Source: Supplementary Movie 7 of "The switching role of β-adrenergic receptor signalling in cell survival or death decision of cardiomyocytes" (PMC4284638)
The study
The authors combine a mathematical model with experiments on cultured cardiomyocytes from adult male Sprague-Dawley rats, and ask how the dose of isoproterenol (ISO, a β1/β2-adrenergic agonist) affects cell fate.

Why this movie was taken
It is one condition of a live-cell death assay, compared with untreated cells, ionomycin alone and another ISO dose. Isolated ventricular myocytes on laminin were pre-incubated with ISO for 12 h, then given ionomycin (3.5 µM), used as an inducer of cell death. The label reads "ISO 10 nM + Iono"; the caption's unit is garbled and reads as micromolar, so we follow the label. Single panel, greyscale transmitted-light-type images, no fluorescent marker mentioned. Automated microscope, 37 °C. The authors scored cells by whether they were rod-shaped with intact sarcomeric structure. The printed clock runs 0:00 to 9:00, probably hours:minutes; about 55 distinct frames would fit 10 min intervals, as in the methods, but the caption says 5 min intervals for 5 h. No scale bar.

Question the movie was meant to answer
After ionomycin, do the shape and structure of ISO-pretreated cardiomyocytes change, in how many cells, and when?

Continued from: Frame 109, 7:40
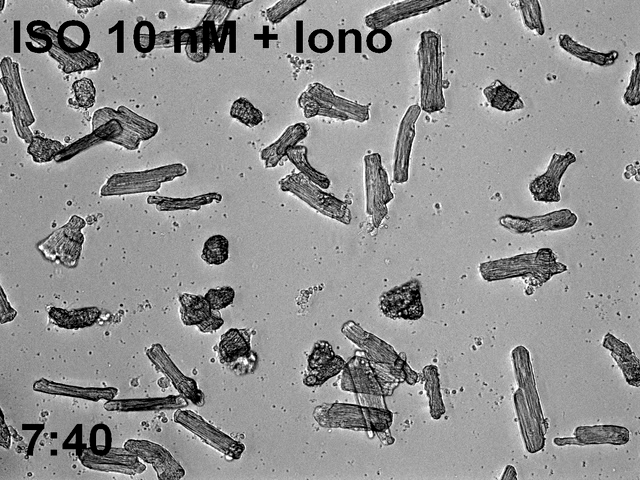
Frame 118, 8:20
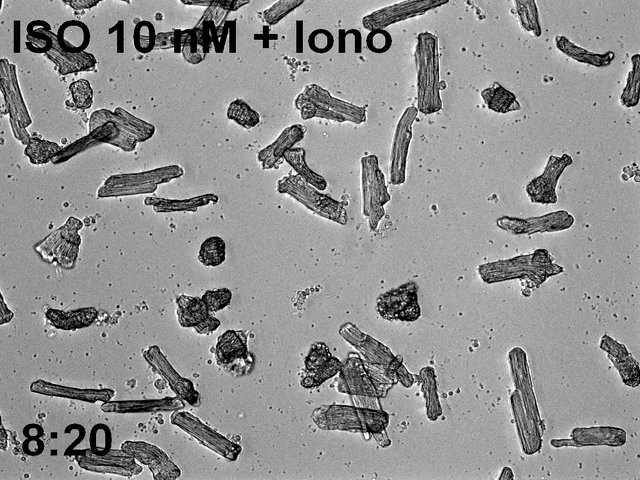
No rod collapses over another forty minutes, but the slow contracture continues. The thick rod with a gathered end loses about 4% of its length, the lower rod of the central group more than 3% and the curved rod near the top edge about 2%, while others keep their length within measurement. The small displacement shared by every cell is stage drift. Full collapses remain at four or five, with none visible for nearly three hours. This long gap suggests that the remaining rods avoid runaway Ca²⁺ overload or that the load has eased, but the creeping cells are not fully relaxed, and none of this can be credited to ISO from this movie.

The collapsed cells also persist as dense, compact bodies without breaking up. Crosslinked myofibrils probably hold each contracted mass together even if its membrane has failed, and an isolated-myocyte culture largely lacks the phagocytes that would clear dead cells in the heart. Corpses therefore accumulate here, so their number reflects all past damage, including losses from before ionomycin. The vesicles at the ragged tip of the central rod swing around it again, still without any sudden change in that cell.

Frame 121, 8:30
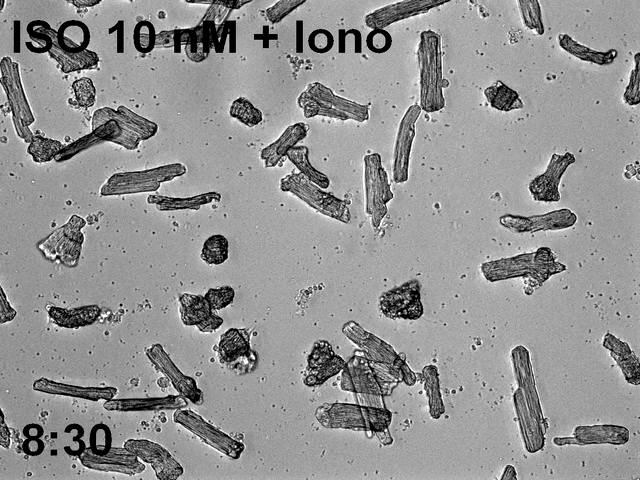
No myocyte gives way for another ten minutes: no rod bunches or newly blebs, any shortening is under about 1%, and full collapses stay at four or five, with none visible for three hours. The small displacement shared by every cell is stage drift.

The way the rods change says something about their Ca²⁺. In other work, overloaded myocytes often fire spontaneous Ca²⁺ waves that briefly shorten or ripple the cell. If many survivors were doing so often, some should be caught contracted in one snapshot and relaxed in the next. Instead some rods keep their length from frame to frame, and those that shorten do so gradually and do not lengthen again. Frequent waves are therefore unlikely in most cells, although brief ones would be missed between frames. In the rods of constant length resting Ca²⁺ is probably low; in the shortening ones a sustained rise, failing ATP supply or slipping attachments remain possible.

The vesicles at the ragged tip of the central rod now gather closer beneath it, as loosely tethered remnants would. The contracted cells neither re-extend nor break up.

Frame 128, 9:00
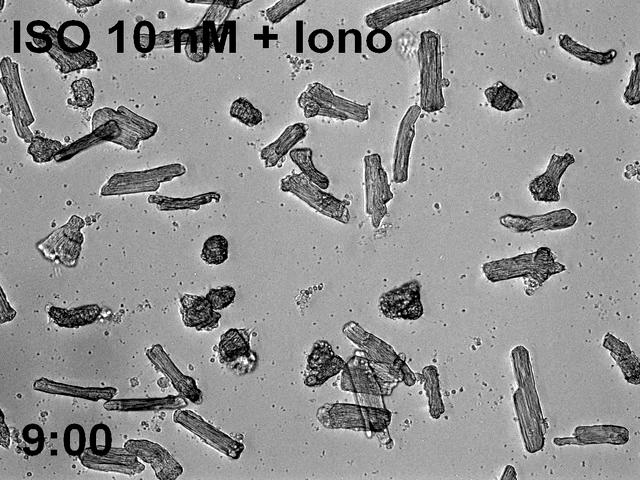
One compromised myocyte gives way late, in the cluster of three contracted cells. At 8:40 it is still blocky and fairly smooth, but by 8:50 it has crumpled into a rounder, rougher mass and stays so at 9:00. Some of its myofibrils could therefore probably still shorten after hours of stability, although final loss of attachment and folding would look similar. It was not a clean rod, so full collapses stay at four or five.

Among the crossing rods, the flared end of a short myocyte draws clear of the rod it had overlapped by 8:40 and remains a broad, blunt end. This is the last step of a slow withdrawal: the cell has been shortening for hours, and its hidden end has slid out from the crossing.

Most initial rods finish the nine hours elongated and textured: full losses were few, abrupt and scattered, the last clear one by 5:30. Many survivors, however, end measurably shorter than they began, and only some keep their full length. Gross rod shape is largely preserved under ionomycin, but not full relaxation, and only the companion movies can show whether ISO helped.

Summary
Rod-shaped ventricular myocytes stay long because anchored myofibrils relax whenever ATP-driven pumps and Na⁺/Ca²⁺ exchange clear Ca²⁺. Ionomycin adds Ca²⁺; where clearance fails, myosin probably over-shortens the sarcomeres into hypercontracture. Some cells were already crumpled or splayed at 0:00. Clear full collapses came by 0:40 (two neighbours, or halves of one cell), by 1:20, by 1:40 and by 5:30. The 1:40 collapse was the cell bunched since 0:20, failing in two steps. Already damaged cells also contracted further, as late as 8:50. None visibly re-extended.

Beneath these sudden losses runs a slow contracture. Of 19 surviving rods followed end to end from 1:00 to 9:00, 14 shortened gradually, by about 7–24%, some bunching at one end; five kept their length within about 2%, so stage drift cannot explain it. Ca²⁺, ATP and membrane integrity were not imaged.

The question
Partly answered. Structure changes fully in a minority: four or five of roughly 40 rod-like cells collapse, about one in ten, mostly within 1 h 40 min, with one later loss by 5:30. Comparing 0:00, 1:00 and 4:20 shows early losses; 4:20 against 7:10 shows the late one. Most survivors shorten partially, best seen between 0:00 and 9:00, so the loss depends on where "rod-shaped" is cut off. Sarcomere banding is not reliably resolved, so intact sarcomeres cannot be scored.

In the companion fields, roughly a dozen of some 36 rods collapse or crumple by 9:00 with ionomycin alone, and more than half of about 35 with ionomycin after 10 µM ISO. Low-dose ISO thus looks protective and the high dose does not, but these are single fields counted by eye, with different starting damage.

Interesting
Slow shortening: in the lower central rod the striations draw back over hours and leave a pale membrane cap, which suggests myofibrils retracting inside the cell. With ionomycin alone the same creep appears, roughly 3–33% where it occurs. Most untreated rods lose 7% or less, though a few lose more, so ionomycin probably adds to it. Partial rigor, raised resting Ca²⁺ or loosening from laminin could each cause it. The shortening is certain; its cause is not. Test with length tracking plus Ca²⁺ and ATP sensors, and with blebbistatin to block myosin.

Warning before collapse: the cell that balled up by 1:40 had bunched by 0:20, and the isolated cell lost by 5:30 was already several percent shorter, with uneven ends, at 4:20. But other bunched or shortening cells survived to 9:00, so confidence is low. In rat myocytes given a venom phospholipase, time to hypercontracture also varied more than twofold between cells, perhaps from their state at isolation (PMC13705572). Test whether early end shape predicts survival across many cells, with local Ca²⁺ and mitochondrial potential imaging.

Neighbours spared from collapse: rods touching collapsed cells remain rods to 9:00, though some shorten slowly, the lower central rod among the most. In other work hypercontracture passes between paired myocytes through gap junctions (PMC12325465); here junctions are probably absent or closed, or clearance suffices. That no rapid spread occurs is clear; the reason is a guess. Test with dye transfer and single-cell laser injury.

